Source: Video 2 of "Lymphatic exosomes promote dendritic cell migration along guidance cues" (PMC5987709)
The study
The authors collect exosome-rich endothelial vesicle (EEV) fractions from the basolateral culture medium of primary human lymphatic endothelial cells (LECs), unstimulated (steady-state) or treated with TNFα, and test what they do to the movement of mature human monocyte-derived dendritic cells.

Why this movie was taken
It is one of three matching movies of an endothelial transmigration assay; this one is the steady-state EEV condition, the others being EEV-free supernatant and TNFα-EEVs. Dendritic cells labelled with a rhodamine dye (5-carboxytetramethylrhodamine, red) were placed on a confluent LEC monolayer (grey, brightfield) in a glass-bottom well. The LECs were transduced to express the chemokine CCL21, which they lose in culture. Single panel, widefield, 37°C. The methods give one image every 2.2 s for 40 min; the file repeats frames and has no printed clock, so its exact timing is uncertain. The length of the white scale bar is not stated for the movie.

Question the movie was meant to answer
How do the dendritic cells behave on the CCL21-expressing monolayer with steady-state EEVs present, and do any cross it?

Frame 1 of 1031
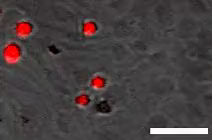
Mature dendritic cells are resting on a sheet of lymphatic endothelial cells (LECs), the cell type they must pass to enter a lymphatic vessel and carry antigen to a lymph node. In tissue, LECs secrete CCL21, which dendritic cells sense through CCR7. The receptor's signalling drives actin-rich protrusions and polarity, letting the cells crawl, probe the endothelial junctions and squeeze through. Here transduction restores the CCL21 that cultured LECs lose, and vesicles from unstimulated LECs are added. The cells sit on the exposed face of the sheet, probably the luminal one, so a crossing here would run opposite to the basolateral-to-luminal route of vessel entry (PMC3828594).

At the start, most dendritic cells have not visibly polarised. Five rhodamine-labelled bodies lie well within the field. Three are compact and rounded with bright refractile rims, which suggests they stand above the monolayer and are only loosely attached. The lower cell at the far side is about half as large again and has a lobe on one side, so it may be two overlapping cells. The fifth, in the lower pair, is slightly drawn out, possibly an early protrusion. The LECs look spread and continuous, with faint, elongated outlines and no obvious gaps; the dark unlabelled bodies cannot be identified. No cell shows the flattened, halo-free shape expected beneath the endothelium, but widefield imaging gives little depth information, so crossing will have to be judged from changes over time.

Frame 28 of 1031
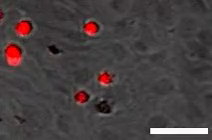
One dendritic cell has begun to polarise and crawl. The upper cell of the lower pair moves steadily away from its neighbour by about half a cell diameter, and small, irregular projections appear and persist on its forward side. The larger stationary dark bodies argue against stage drift. Probably CCR7 signalling to CCL21 is driving actin polymerisation at that front while myosin contraction draws the body along, but one cell's path cannot show whether it is following a gradient or wandering, or what the vesicles contribute.

Its neighbour has instead rounded up and shifted only slightly, so the drawn-out side noted earlier was a transient extension, not a lasting front. The large far-side cell's lobe lengthens slightly. The lobe looks paler because it is brighter in brightfield, not because it clearly holds less rhodamine, so it could be a broad protrusion or an overlapping second cell. The compact cell beside it puts out a few short projections mid-interval and withdraws them again. A sixth labelled cell edges into view beyond it. The migrating cell keeps its refractile rim, so it appears to be exploring the upper LEC surface; there is no sign of crossing.

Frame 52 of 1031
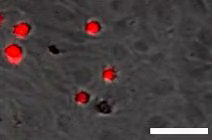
The crawling dendritic cell holds its polarity, advancing a little under half a cell diameter on the same course. Its projections extend, shift and withdraw but stay mostly on the forward side, so the front persists while individual protrusions turn over. That fits actin repeatedly assembling and disassembling at a stable leading side, probably sustained by CCR7 signalling.

A second cell, the compact neighbour of the elongated cell, is activating. It shifts slightly away from the crawler, and late in the interval small projections form again on the side where they appeared briefly before, so this cell seems to keep a favoured protruding side. These opposed directions, with the dark bodies fixed, argue against drift or flow and give no hint of a shared gradient, though two cells are too few to exclude one.

The elongated cell's paler lobe shortens, consistent with retraction or greater overlap with a second cell. The crawler's former neighbour hardly moves. Both moving cells remain compact and refractile, so they still appear to lie above the LECs, and none has visibly crossed.

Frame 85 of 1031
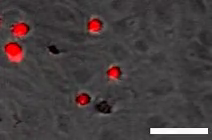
The crawling dendritic cell keeps moving while its front reorients. It gains about a third of a cell diameter, still drawing away from its former neighbour, but its path bends slightly away from the upper cell. The projections change side with it: they swing round the advancing edge, then mostly withdraw, leaving a smoother outline at the end. That fits actin assembly shifting to a new part of the cortex and then weakening, as in exploratory crawling. It could be a pause before re-polarising or projections out of focus, so the stable front I described earlier is less fixed than it seemed.

The upper cell now edges steadily away from the others by about a fifth of its diameter, without obvious projections, so active crawling is uncertain. The activating cell at the far side keeps its projections and creeps slightly toward them. Beside it, the elongated cell's paler lobe shifts sideways relative to the brighter body, compatible with reshaping or an overlapping cell. The compact, refractile cells give no sign of crossing.

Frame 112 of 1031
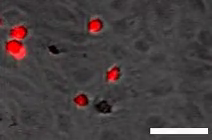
The crawling dendritic cell stalls and rebuilds its protrusions instead of travelling on, so the smooth outline earlier was a pause, not a loss of motility. Projections reappear on the side away from its former neighbour, swing toward the upper cell, and the body ends up drawn out roughly along that line, with little net displacement. That fits actin assembly restarting and relocating along the cortex while the cell probably samples the LEC surface before choosing a new course.

Its former neighbour moves about a quarter of a diameter toward it and returns, then ends with a blunt point on the opposite side, perhaps a new front. The activating cell and the elongated cell close on each other, each moving about a fifth of a diameter, until they nearly touch. The activating cell turns to do this although its projections remain mainly on another side, so they are not steering it. The paler lobe swings round the brighter body, keeping a rounded outline. This favours an overlapping second cell, and its weak rim may reflect a different depth or a flatter shape, but crossing cannot be inferred. The upper cell has stopped drifting.

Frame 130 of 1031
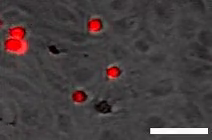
The dendritic cells are switching between protruding and rounding up rather than committing to one direction. The crawler withdraws the elongated front it had built toward the upper cell and becomes compact, with only tiny projections and almost no net movement. Local actin assembly has probably given way to more even cortical tension, leaving that front as another abandoned probe.

Its former neighbour first shifts toward its blunt point, then loses the point and turns toward the upper cell's side of the field, travelling about a quarter of a diameter in all. The point may therefore have led a brief step, but it was not a lasting front.

The activating cell loses its obvious projections and comes into apparent contact with the elongated cell. The paler lobe swings further round and widens into a rounded crescent behind the bright body, strengthening the overlapping-cell interpretation. The crescent could reflect less overlap or some spreading; without depth information, it does not show crossing. The upper cell stays in place, and the isolated cells remain refractile above the LECs.

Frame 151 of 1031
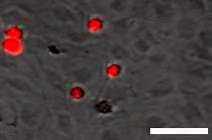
The dendritic cells at the far side are packing more closely while the others keep exploring in short steps. The paler lobe slides toward the bright body, shrinking from a broad crescent to a thin rim as the bright area becomes fuller and rounder. Greater overlap of two cells explains this best, although retraction of a spread region would look similar. The activating cell moves about a fifth of a diameter in the same direction and stays in contact, so the group may be shifting together through adhesion or pushing. One cell could be passing over another, but this view cannot separate that from movement beneath the LECs.

The crawler's former neighbour continues its turn, moving steadily about a quarter of a diameter and ending round. It has therefore kept moving without a lasting, visible front, probably using small or out-of-focus protrusions. The crawler becomes smoother and barely advances, and the upper cell stays put. All three remain refractile, with no sign of crossing.

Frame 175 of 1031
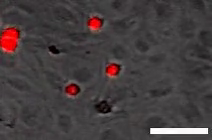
The far-side dendritic cells tighten into a compact pair that shifts together toward the edge of the field. Early in the interval the paler rim disappears and the body beside the activating cell narrows to nearly single-cell width, with a bright seam along their contact; the joint movement then slows. Either a second cell is now stacked almost exactly in line with the first, or one cell has pulled in a spread lobe by cortical contraction. The small final outline makes retraction more plausible than my earlier notes allowed. Neither reading shows passage through the LECs.

The crawler's former neighbour travels furthest among the isolated cells, about 0.4 of a diameter, now bending toward that pair. It becomes slightly drawn out with small points, suggesting renewed polarity, though approach does not prove attraction. The crawler barely moves but regains fine projections, so it is still probing; the upper cell edges away slightly. All three remain refractile, probably above the endothelium.

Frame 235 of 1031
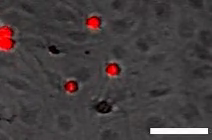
The far-side pair moves first as a unit and then as two cells acting separately. Both members shift toward the edge of the field early on. The lower one then nearly stops, while the one farther from the crawler's former neighbour continues, totalling just under half a diameter. A cleft deepens between them and each outline becomes rounder, although the seam shows they still touch. Probably each cell's cortical tension is peeling back part of the contact, so their adhesion is loose enough for one to slide past the other. That weakens the idea of a firmly coupled cluster, but the field edge now cuts off part of both cells.

The crawler's former neighbour does not sustain its apparent polarity. It moves about a fifth of a diameter, mostly early, toward the upper cell's side of the field, then withdraws its points and slows. The crawler stays in place with short-lived projections, and the upper cell barely shifts. All three isolated cells remain compact and haloed, giving no sign of crossing.

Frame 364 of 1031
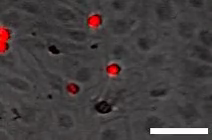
The main change is in the crawler's former neighbour, which abruptly loses about a third of its rhodamine signal without travelling far. The loss takes only about 25 frames in mid-interval, roughly a minute if the frames span the assay evenly, and then levels off. Over the same frames its brightfield outline shrinks by about a fifth and its bright rim thins. No other dendritic cell makes this step, and bleaching or lamp drift would not produce one in a single cell. Sudden loss of dye and volume through a damaged membrane fits the shrinkage. Settling closer to the LECs or a focus shift, possibly an early step toward crossing, would also dim it, but the outline stays compact rather than spreading; widefield imaging cannot settle this. The cell jitters in place, ending under a fifth of a diameter away from the far-side pair.

The pair slides further past the field edge, the lower cell by about 0.4 of a diameter. They first press together, then the cleft reopens, supporting loose, adjustable adhesion.

The crawler stays in place with small changes to its outline, and the upper cell shifts slightly. Both remain haloed, so they probably still sit above the monolayer; no crossing is established.

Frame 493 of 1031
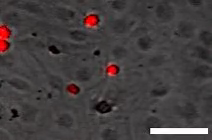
The crawler, still fixed in place, begins to show something flat beside it. From about mid-interval a very faint rhodamine patch appears against one flank and slowly strengthens, while the bright rounded body shrinks by about a tenth. A thin protrusion pushed along or under the LECs would look like this, with the cell feeding a little cytoplasm into it. The signal is so weak that out-of-focus light is not excluded, and the body keeps its halo, so this is not yet evidence of crossing.

The other dendritic cells stay active at their edges but barely travel. The upper cell's outline becomes irregular, it is briefly drawn out mid-interval, and it ends about a fifth of a diameter toward the edge pair's side. Actin is probably pushing out small protrusions that grip the LECs too weakly or too briefly to carry the body far.

The crawler's former neighbour remains dim and becomes slightly angular, without flattening or moving away. Its failure to recover or spread weakens the idea of an early step toward crossing and leaves dye loss from a damaged cell the simpler reading, though a lasting difference in depth is possible.

The edge pair presses together, then a deeper cleft reopens, again fitting loose adhesion. The LEC sheet shows no obvious gap.

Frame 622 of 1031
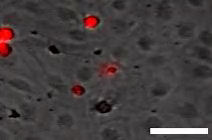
The crawler is probably crossing the endothelium, the first convincing candidate in this movie. The faint rhodamine patch beside it grows slowly at first, then expands into an irregular, thin sheet, first on one flank and then around much of the body. The transfer has a fast phase: within about 25 frames, roughly a minute if the frames span the assay evenly, the area of the brightest part of the body falls by almost nine-tenths while the flank signal about doubles, and the refractile rim is lost. A small core then lingers to the end. This fits cell contents moving from a rounded body above the LECs into a flattened part beneath them, with actin spreading the front and myosin squeezing the rear through; the lingering core could be a slower part such as the nucleus. Spreading on the upper surface remains possible, and dye leakage is less likely because the signal stays local and textured.

The crawler's long stay here may have included probing an exit site: in cultured mouse-cell assays, dendritic cells arrest for 3–15 min before crossing, mostly where several LECs meet (PMC11294460), though the junctions are not visible here.

Its dim former neighbour moves about 0.4 of a diameter toward it, mostly early, but stays compact. The edge pair moves back into the field, still touching; its lower cell dims unevenly without spreading. The upper cell becomes smoother and stays put.

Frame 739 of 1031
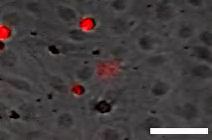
The crawler has probably finished crossing and now lies flattened beneath the LECs. Its small core fades steadily and merges into the surrounding rhodamine patch, which becomes a mottled sheet with no refractile rim, nearly twice as long as a rounded cell. The core's disappearance fits the last of the body, perhaps including the nucleus, being squeezed through by rear myosin contraction while the part below spreads on the substrate. The LEC sheet shows no lasting hole, as expected if the opening is narrow and recloses. Flattening on the upper surface, or death with dye loss, is not excluded, though the patch keeps ragged, defined edges.

At the very end the sheet looks brighter and more even, but the other labelled cells brighten in the same instant, so this is exposure and not further spreading. Its former neighbour shares that brightening and otherwise stays compact, dim and in place, so it has not recovered. The upper cell moves about 0.3 of a diameter toward the edge pair, mostly late, still haloed. The pair's lower cell moves largely out of view as its visible part dims.

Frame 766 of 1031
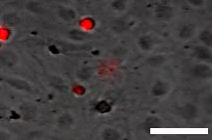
The flattened crawler stays where it spread, without starting to crawl and with little real change. Its edges remain ragged, the mottled rhodamine pattern it already had persists, and two small darker spots become easier to pick out. Those spots could be vesicles, the nucleus, local thickness or LEC structures lying over it. The sheet's signal drops by about a seventh from its level just before the interval, but the compact former neighbour loses nearly the same fraction, so the drop is an imaging change rather than dye loss or thinning in this cell. Brief bright frames within the interval affect the labelled cells together in the same way. The lack of renewed polarity fits a cell settled beneath the LECs after crossing, but it would also fit a dying one, so completed crossing remains probable, not proven.

The crawler's former neighbour stays compact and does not move. The edge pair shifts slightly, carrying its lower cell almost out of view. The upper cell remains round, haloed and nearly stationary, probably still above the monolayer.

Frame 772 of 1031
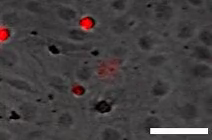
The dendritic cells hold their state over this very short interval. The flattened crawler keeps its position, ragged outline and mottled rhodamine pattern, with the same dark spots throughout. This pattern therefore belongs to the cell or the LECs over it, and the cell is not visibly re-polarising or crawling beneath the endothelium. Its stability fits a cell spread and anchored after probable crossing, but a dying cell would also stay still, so that question remains open.

A momentary brightening raises the flattened crawler and its compact former neighbour to about double, and the upper cell by less, probably because its signal is already near saturation. All return at once to their previous levels, so this is an illumination or exposure change rather than a biological response.

The upper and edge cells shift only slightly and stay rounded, with no new crossing.

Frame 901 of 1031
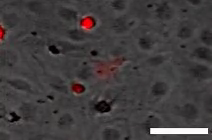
The flattened crawler is protruding again, which makes a dying cell leaking dye much less likely than my earlier notes allowed. Early in the interval it extends a tapered arm away from its former neighbour, by about 0.4 of a rounded cell's diameter. The arm then holds while the opposite flank spreads slightly and a notch forms between them, leaving a branched outline. Actin assembly is probably driving these thin extensions while adhesions anchor the middle, as expected of a live cell probing the narrow space beneath the LECs. Opposed extensions without net travel suggest exploration rather than renewed polarity. Spreading on the upper surface remains possible, but the missing halo still favours completed crossing.

Its dim former neighbour shifts slightly toward the upper cell's side and becomes a little oval without flattening. The remaining edge cell moves another third of a diameter out of view, and the upper cell stays round and haloed, so no second crossing is evident.

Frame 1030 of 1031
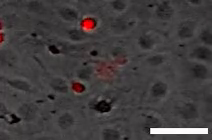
The flattened crawler holds its new arm but reshapes it, making no further advance. The tapered arm gathers into a rounded lobe by mid-interval and stays joined to the body by a narrow neck, while the opposite side keeps its ragged edge. Probably the tip is anchored while actomyosin contraction thins the neck, and cytoplasm or vesicles collect in the lobe. The dark spots that had persisted in the body lose their clear outline late, consistent with continued internal rearrangement. This supports a live, probing cell beneath the LECs, though depth remains unproven.

Its dim former neighbour and the upper cell stay compact and nearly stationary. At the field edge, the visible cell slides slightly and a second labelled body appears late. It lies on the opposite side of that cell from where its lower partner left, so it is probably another cell, perhaps the one glimpsed at this edge early in the movie, rather than the partner returning.

By the end, one of the cells followed has probably crossed, while the others mostly made short, unsustained movements. Without the matching movies, the steady-state vesicles' contribution cannot be judged.

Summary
To enter a lymphatic vessel, mature dendritic cells crawl on lymphatic endothelium, probe it and squeeze through; CCL21 sensed by CCR7 promotes the actin protrusion and polarity this needs. Here they sit on the exposed face of the sheet, probably luminal, so crossing runs opposite to the basolateral-to-luminal route of vessel entry (PMC3828594). The cells explored far more than they travelled. Times assume the frames span 40 min evenly, which is uncertain.

From frames 1 to 112 (0–4 min), one of five clearly visible bodies polarised and crawled about one diameter, then stalled. Its former neighbour moved in short steps, and a far-side pair came into contact, slid and partly separated (to frame 235, 9 min). Protrusions formed and withdrew without producing lasting fronts. Near frame 290 (11 min), the former neighbour lost about a third of its dye within about a minute and shrank, without flattening.

From about frame 460 (18 min), a faint rhodamine patch appeared beside the stalled crawler. Between frames 549 and 573 (21–22 min) most of the bright, refractile body emptied into a thin sheet, and the last core merged by about frame 739 (29 min), probably by passing beneath the LECs. By frame 901 (35 min) it had extended an arm, which became a lobe by frame 1030 (40 min). The upper cell stayed rounded above the sheet.

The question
With steady-state EEVs present, dendritic cells on the CCL21-expressing monolayer mostly stayed compact, probed and moved briefly in different directions. One probably crossed, after a long stay at one site; no other crossing was evident.

The movie answers partly. Frames 1, 112 and 235 show limited crawling followed by arrest, frames 493, 622 and 739 show the rounded body becoming a flat sheet, and frames 901 and 1030 show it still changing shape. Widefield imaging cannot prove the sheet lies beneath the LECs, but in the matching TNFα-EEV movie cells also change from rounded and bright-rimmed to dim and flat, then crawl and reshape, which supports the reading. In the EEV-free movie no cell was seen to become such a lasting sheet. With one field per condition, few cells and edge losses, this cannot show whether the steady-state vesicles helped, hindered or had no effect.

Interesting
1. The crawler stayed almost in place for about 13 min (frames 112 to 460), while most of its body then transferred in about one minute. Finding or opening an exit site may be slower than passing through it. In another LEC culture, dendritic cells arrested for 3–15 min before crossing, and 84% crossed where several LECs meet (PMC11294460). The arrest here is clear, but its meaning is uncertain. Confocal imaging with labelled VE-cadherin and LEC membrane would show whether it waited at a junction.

2. After flattening, the same cell sent out an arm that became a necked lobe, without leaving, whereas flattened cells in the TNFα-EEV movie travelled. It may be anchored or confined beneath the LECs. Reshaping is clear; confinement is a guess, and one cell cannot show an effect of the vesicles. Volumetric imaging with an actin reporter, before and after blocking integrins or myosin, could test this.

3. Dark oval areas, probably LEC nuclei, become steadily clearer between frames 1 and 1030. The LECs may be thinning or changing shape, perhaps in response to the dendritic cells or vesicles, but focus drift is at least as likely. I have low confidence in a biological cause. Focus-locked imaging with nuclear and membrane labels, with and without dendritic cells and EEVs, would distinguish these.

